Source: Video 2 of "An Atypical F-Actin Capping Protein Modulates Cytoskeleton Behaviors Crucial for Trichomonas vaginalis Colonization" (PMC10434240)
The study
The authors compare cultured isolates of the parasite T. vaginalis and study how actin and an actin-associated protein relate to the parasite's shape, movement and attachment to host cells.

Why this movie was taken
It is part of the basic comparison of two isolates, T1 and TH17, each filmed with host cells. This one shows T1, an isolate the authors class as nonadherent, not genetically modified or drug-treated. Trophozoites were co-cultured with human vaginal epithelial cells (VK2/E6E7, called hVECs) in a glass-bottom dish. It is a single-panel, greyscale phase-contrast time-lapse from an inverted microscope (40x objective), with no fluorescent marker. The printed clock runs from 0 to 3600 sec. The legend gives one frame per 30 s; the methods say 15 s. No scale bar is given, and no label marks the cell types. The video-editor logo is not part of the experiment.

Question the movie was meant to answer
What shape do T1 parasites have, how do they move, and how do they interact with the host cells and the glass over time?

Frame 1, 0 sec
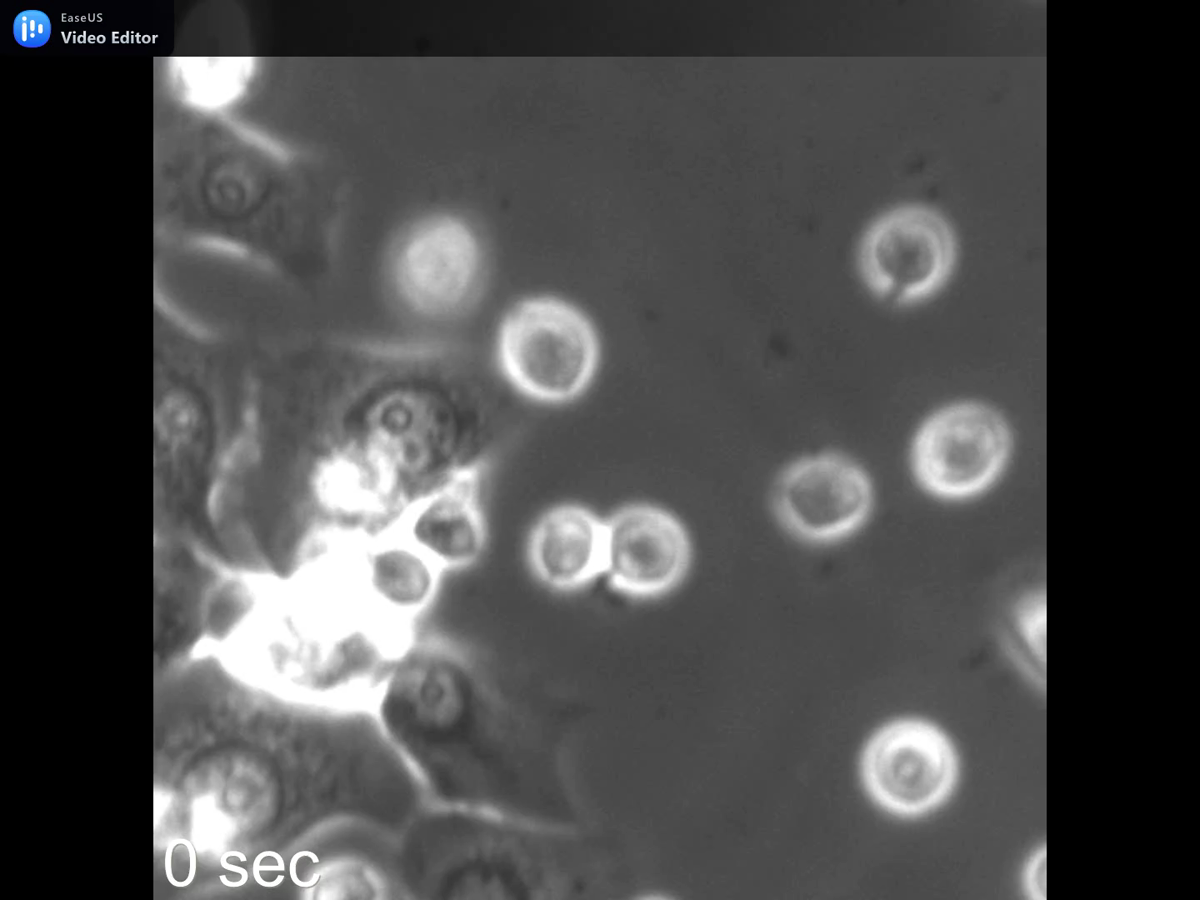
Two cell types share this dish: human vaginal epithelial cells, and *Trichomonas vaginalis*, the extracellular parasite that colonises that epithelium. The hVECs are the thin, spread cells with large nuclei and clear nucleoli, anchored to the glass and to one another as a patchy sheet. The rounded cells over the bare glass are most likely T1 trophozoites, though nothing labels them.

From other work, a free trophozoite is ovoid and swims with four anterior flagella and an undulating membrane, while a microtubular axostyle supports its body. On contact, adherent isolates can remodel cortical actin and flatten into an amoeboid form that grips the surface and crawls. The movie asks how far T1, classed as nonadherent, does this.

At time zero the presumed parasites are compact and round, with thick phase halos and no visible lamellipodia or pseudopods, so they have barely spread. One is blurred, probably floating above the focal plane. Two are joined by a bright bridge, which could be late division or simply contact. The very bright clump on the epithelial sheet may be piled-up parasites, rounded or dying hVECs, or both. One frame cannot separate weak attachment from simple resting on the glass; whether the cells drift, swim or stay will help.

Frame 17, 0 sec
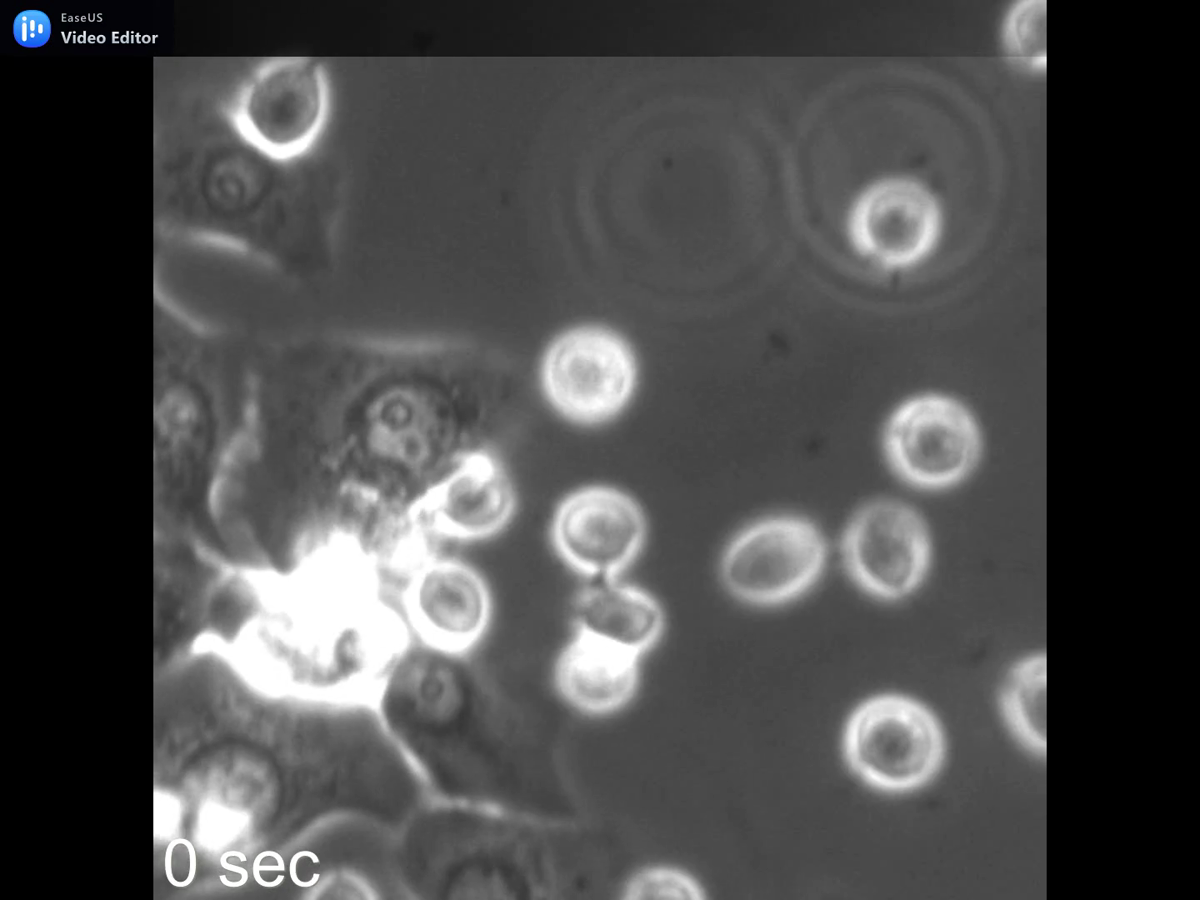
The T1 parasites stay rounded and shift about without spreading, which suggests they are only loosely held, if attached at all. Cells over the glass jostle by up to about a body width in different directions, turning between round and ovoid outlines, while the hVECs stay put. Flagellar beating probably drives much of this, since a uniform current would carry them together, but no flagella are resolved. The earlier blurred cell has gone, and faint rings mark others passing well out of focus, so parasites evidently also move through the medium.

The joined pair came apart, then touched again and gained a third cell. This corrects the division option: the bright bridge was more likely merged phase halos at a reversible contact.

At the clump's edge, two cells have become rounder and more distinct, and a bright body beside the hVEC nucleus has left, so part of the clump is probably weakly held parasites. The printed clock still reads zero, but at the legend's spacing the separate images are about 30 s apart. In other work T1 swims over glass at about 2.6 µm/s on average (PMC9810166), several body lengths in that time, so cells that shift less than a body width are not swimming freely; rolling in place fits better.

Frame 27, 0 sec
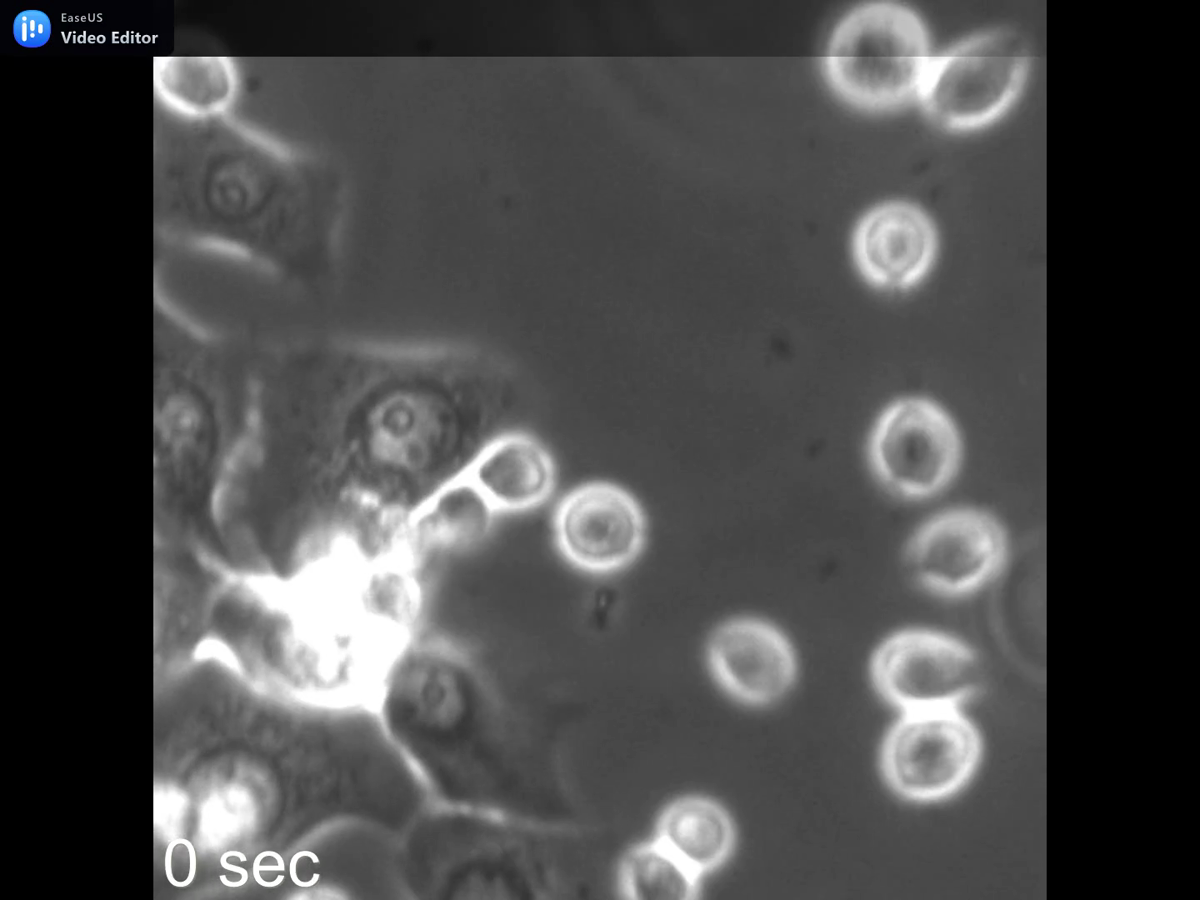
The T1 parasites keep making and losing contacts without settling. The three-cell group on the glass tightened into a bright cluster, then broke up and left its place within a few recorded frames. New touching pairs sit elsewhere, though the jumps are too large to trace every member. Such quick separation argues against firm cell-to-cell adhesion; chance encounters between motile cells, or brief weak sticking, would explain it. The cells remain round or ovoid with no spreading edge, so none shows the amoeboid change.

Contact with the epithelium looks more mixed. One rounded cell stays at the clump's outer edge, now joined to it by a narrow bright strand. This could be a membrane tether or a drawn-out cell end, but overlapping halos or clump material could look the same. The distinct cell below it has lost its place, either leaving or merging into the clump. The parasite over the upper hVEC has moved toward that cell's margin, while the hVECs themselves keep their outlines, with no visible retraction.

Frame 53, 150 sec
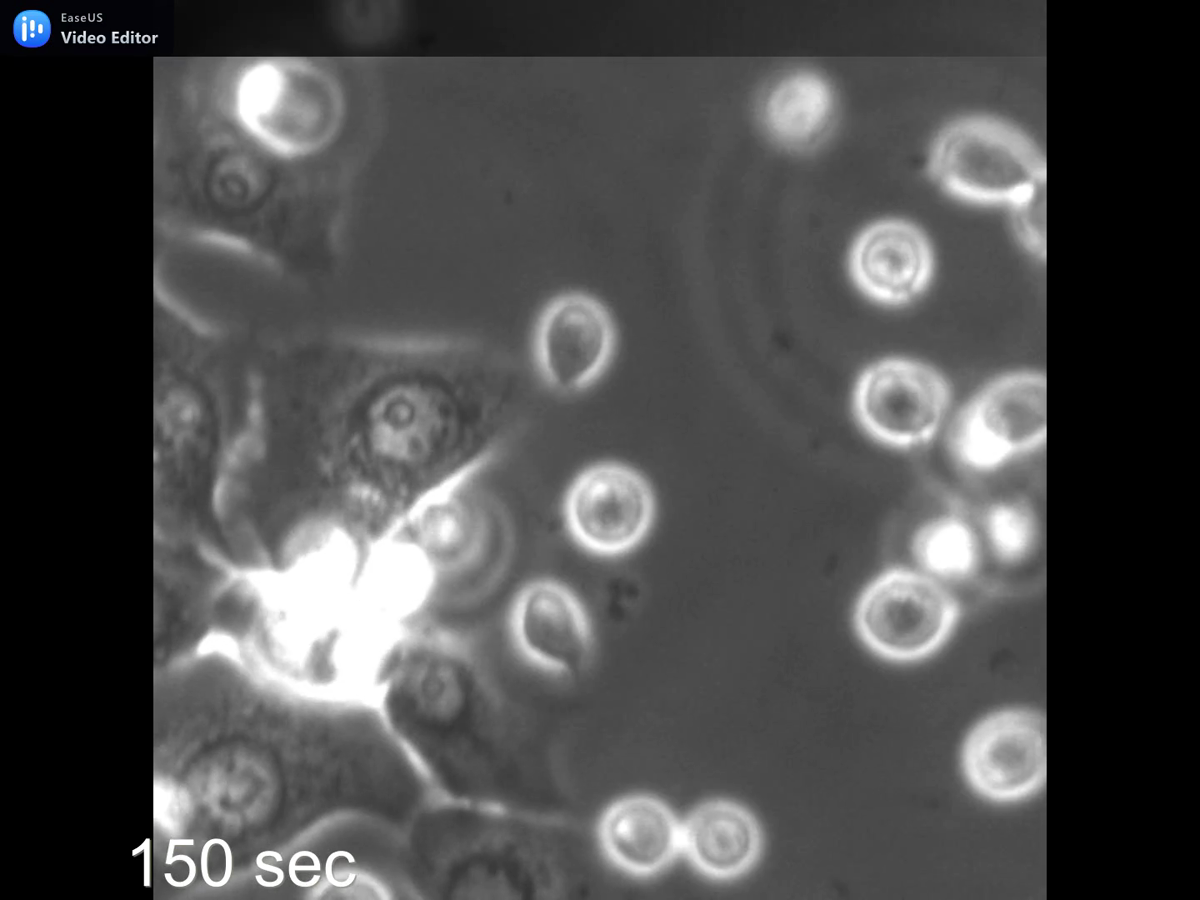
The T1 parasites treat the epithelium much as they treat the glass: they arrive, rest and leave without flattening. The cell at the clump's outer edge briefly touched its round neighbour, then moved off the strand and now lies free. The strand remained behind along the hVEC border, so it was probably epithelial edge or clump material, which weakens the earlier idea of a parasite tether. Bright cells over the lower hVEC have also gone, uncovering an intact-looking nucleus, while the upper hVEC lost one visitor and gained others. The clump's core persists, so some of its members may be held more firmly, or may not be parasites.

Two cells near the epithelium now taper at one end, fitting the ovoid swimming form, with the axostyle perhaps shaping the tip. A few round cells barely moved; one, far out over the glass, has kept its place since the start. Staying without spreading could be weak attachment or simple settling. The clock label jumped 150 s in one step, but the separate images come about 30 s apart, so each departure is placed to within about half a minute.

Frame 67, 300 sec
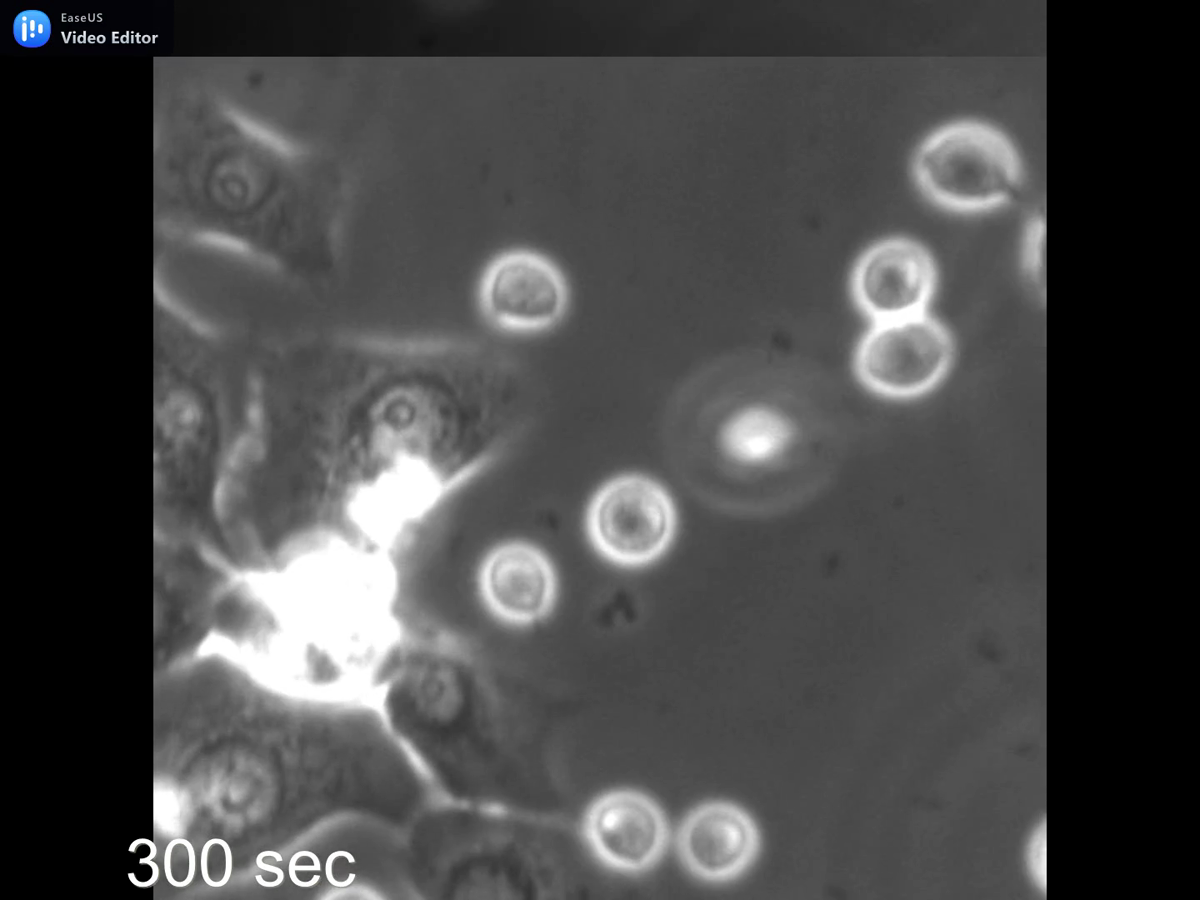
The T1 parasites over the glass are still turning over, as expected if little holds them there. The cluster beside the bare glass has dispersed: its two bright, out-of-focus cells left first, and the in-focus cell below them lingered before going too. Elsewhere two neighbours came into contact, while the lower pair pressed together and then parted; its bright bridge vanished as a gap opened, supporting merged halos rather than a cytoplasmic link.

Both tapered cells have become rounder without spreading. They may have rolled so the posterior tip, probably shaped by the axostyle, no longer lies in profile, or the cell body itself may have changed shape.

On the epithelium, the upper hVEC lost its visitors and kept its nucleus and margin. One rounded cell rested briefly above the clump, then disappeared, while a bright mass built up along the border beside the central hVEC's nucleus. Parasites may therefore be gathering at this cell junction, but the glare hides whether they are attached or merely piled up.

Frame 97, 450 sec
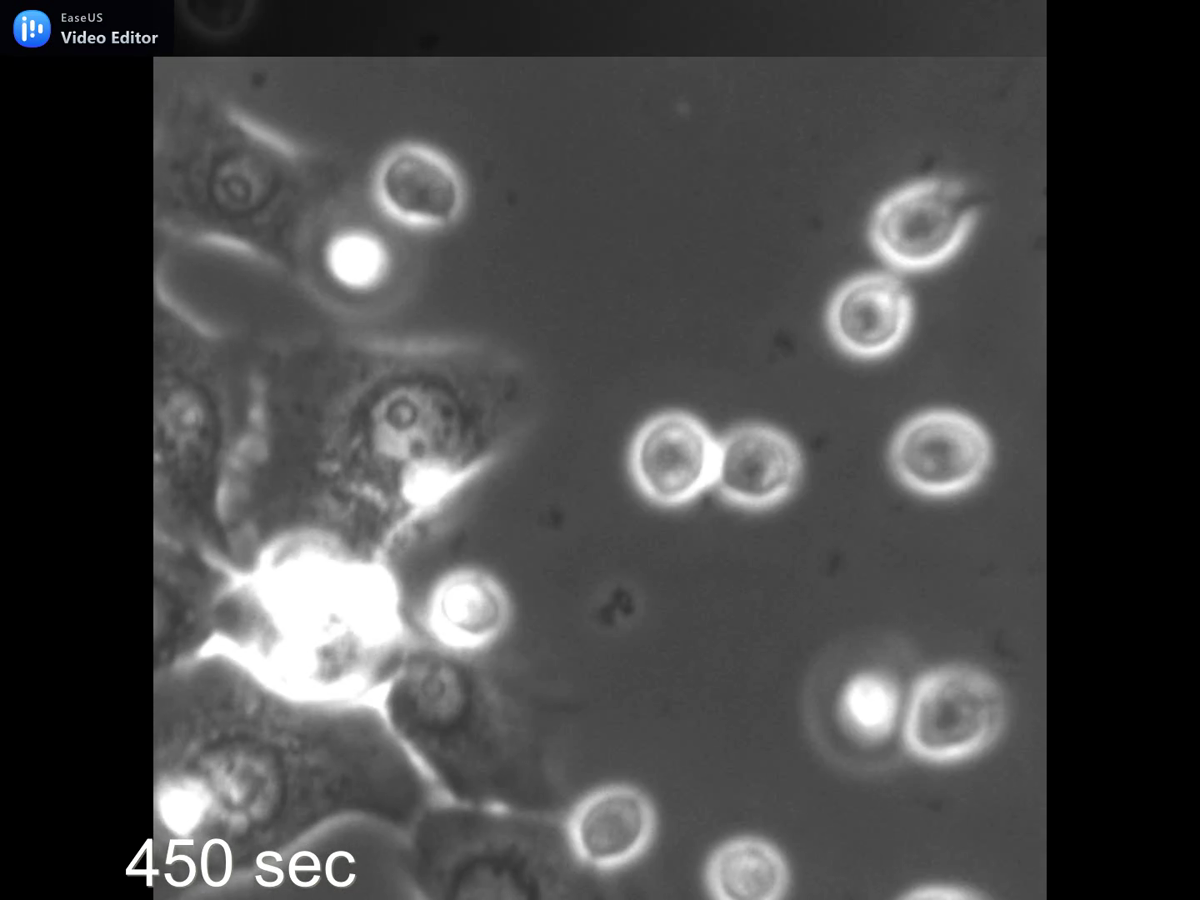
The T1 parasites continue to move on and off the epithelium. Most of the bright mass beside the central hVEC's nucleus dispersed, uncovering granular cytoplasm and an intact margin, with one bright body left at the border. That weakens my earlier suggestion of gathering at this junction. The round parasite by the clump moved up against this margin, then dropped back to the clump's edge without flattening.

Over the glass, the long-touching pair separated and one member came to lie beside another neighbour, while a newcomer met the lone central cell. Contacts therefore keep changing partners.

The parasite above the central hVEC changed from round to pointed and back to ovoid, so the taper is reversible; rolling to bring the axostyle tip into profile would explain this, as would brief deformation. A cell farther out also shows a fine projection at one end, perhaps that tip or flagella. One larger, slightly angular cell keeps a thick halo, so it is not convincingly amoeboid.

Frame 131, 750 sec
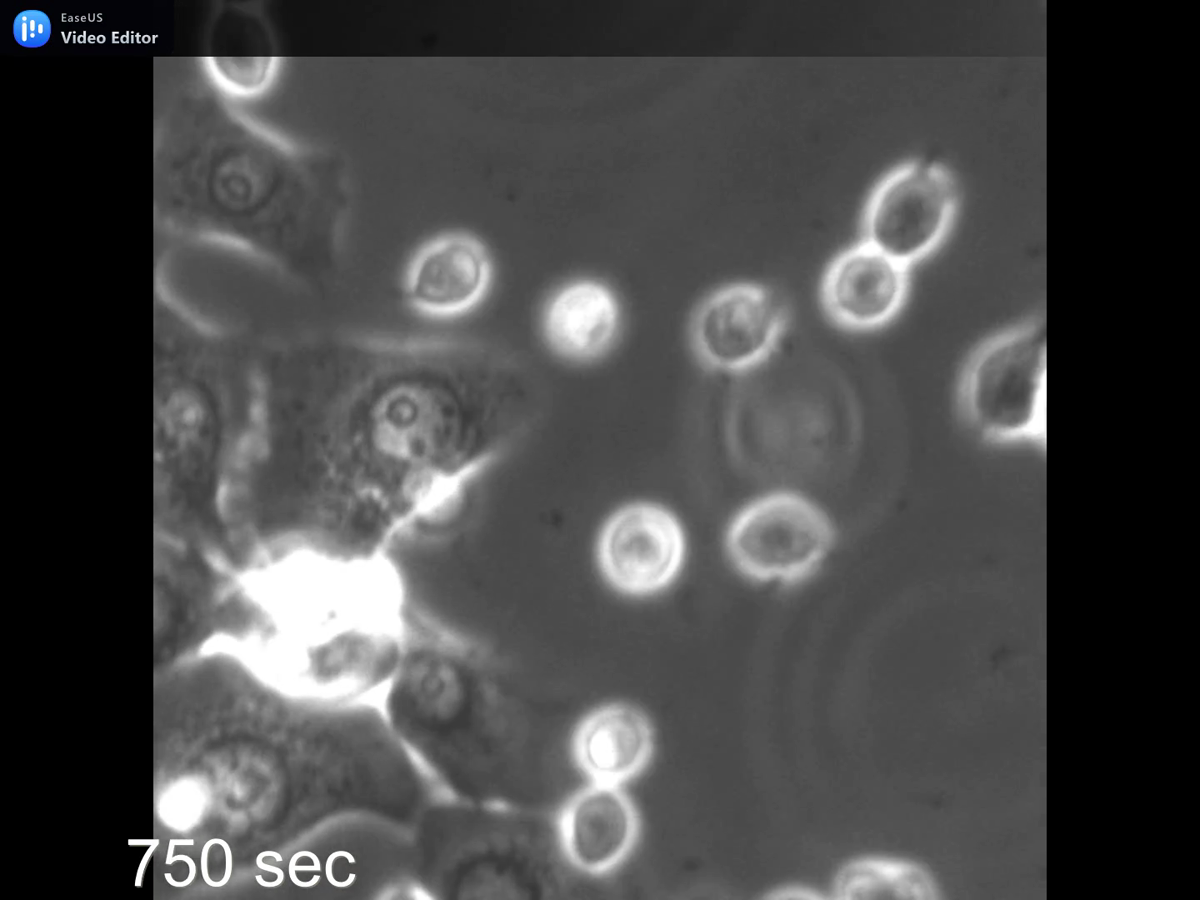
The T1 parasites now show slow displacement near the glass. The cell from the clump's edge can be followed: it moves out over bare glass in steps of up to about a body width per image, roughly 30 s, then curves back to touch the parasite at the lower hVEC margin. T1 swimming at its reported average of about 2.6 µm/s (PMC9810166) would cover several body lengths in that time, so this is not free swimming. It stays round to ovoid with no leading edge, so it is probably rolling or being pulled by its flagella rather than crawling with actin.

Several parasites carry a short dark tuft at a gap in the halo, and its direction changes. This is probably the anterior flagella, so the cells are turning in place; my earlier statement that no flagella are resolved may need softening.

The central pair lost its bridge and drifted apart, while the outer pair stayed in contact, so contact durations vary. The parasite near the upper hVEC slid along to the central hVEC's margin, then moved slightly off it. The clump core persists and the hVEC nuclei look unchanged. A large angular cell entering at the edge is too cropped to call amoeboid.

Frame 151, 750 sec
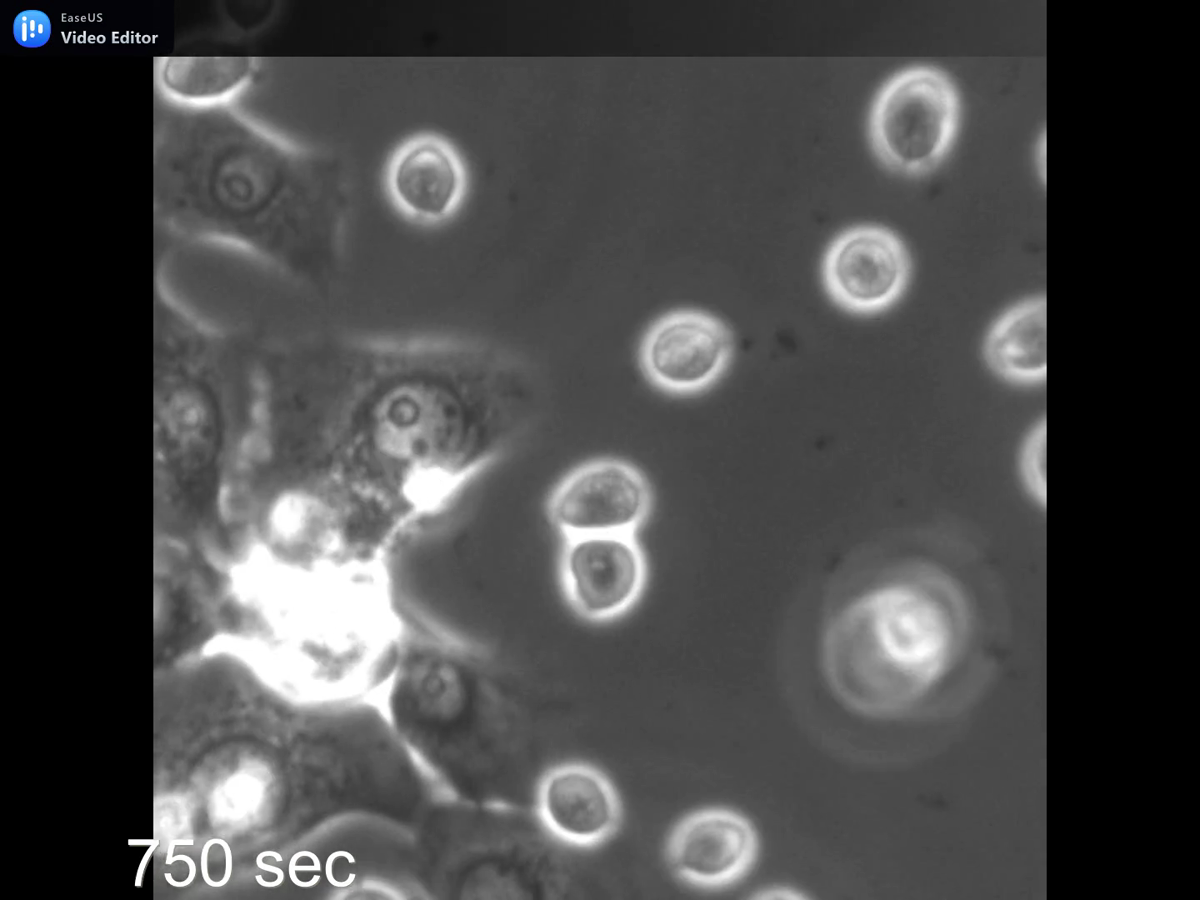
The T1 parasites keep exchanging partners, showing that contact between them is common but usually easily undone. At the lower hVEC margin, one touching parasite overlapped its neighbour, perhaps passing partly above it, then came down beside it and separated; the other stayed near the margin. The outer pair, in contact through the previous interval, also parted.

Meanwhile, one parasite over the glass moved about a body width to its neighbour. Their facing sides now look flattened, so the cells probably deform against each other, although merged halos blur the boundary. Before this, that parasite carried a short, straight dark projection, which could be bundled flagella or the axostyle tip; this makes my flagellar reading of the dark tufts less certain.

The large angular cell looked rounder before reaching the field edge, arguing against stable amoeboid spreading. Bright bodies appeared above the clump and over the lower hVEC's nucleus, while blurred cells passed above the glass. Parasites probably still visit the epithelium, whose margins remain intact.

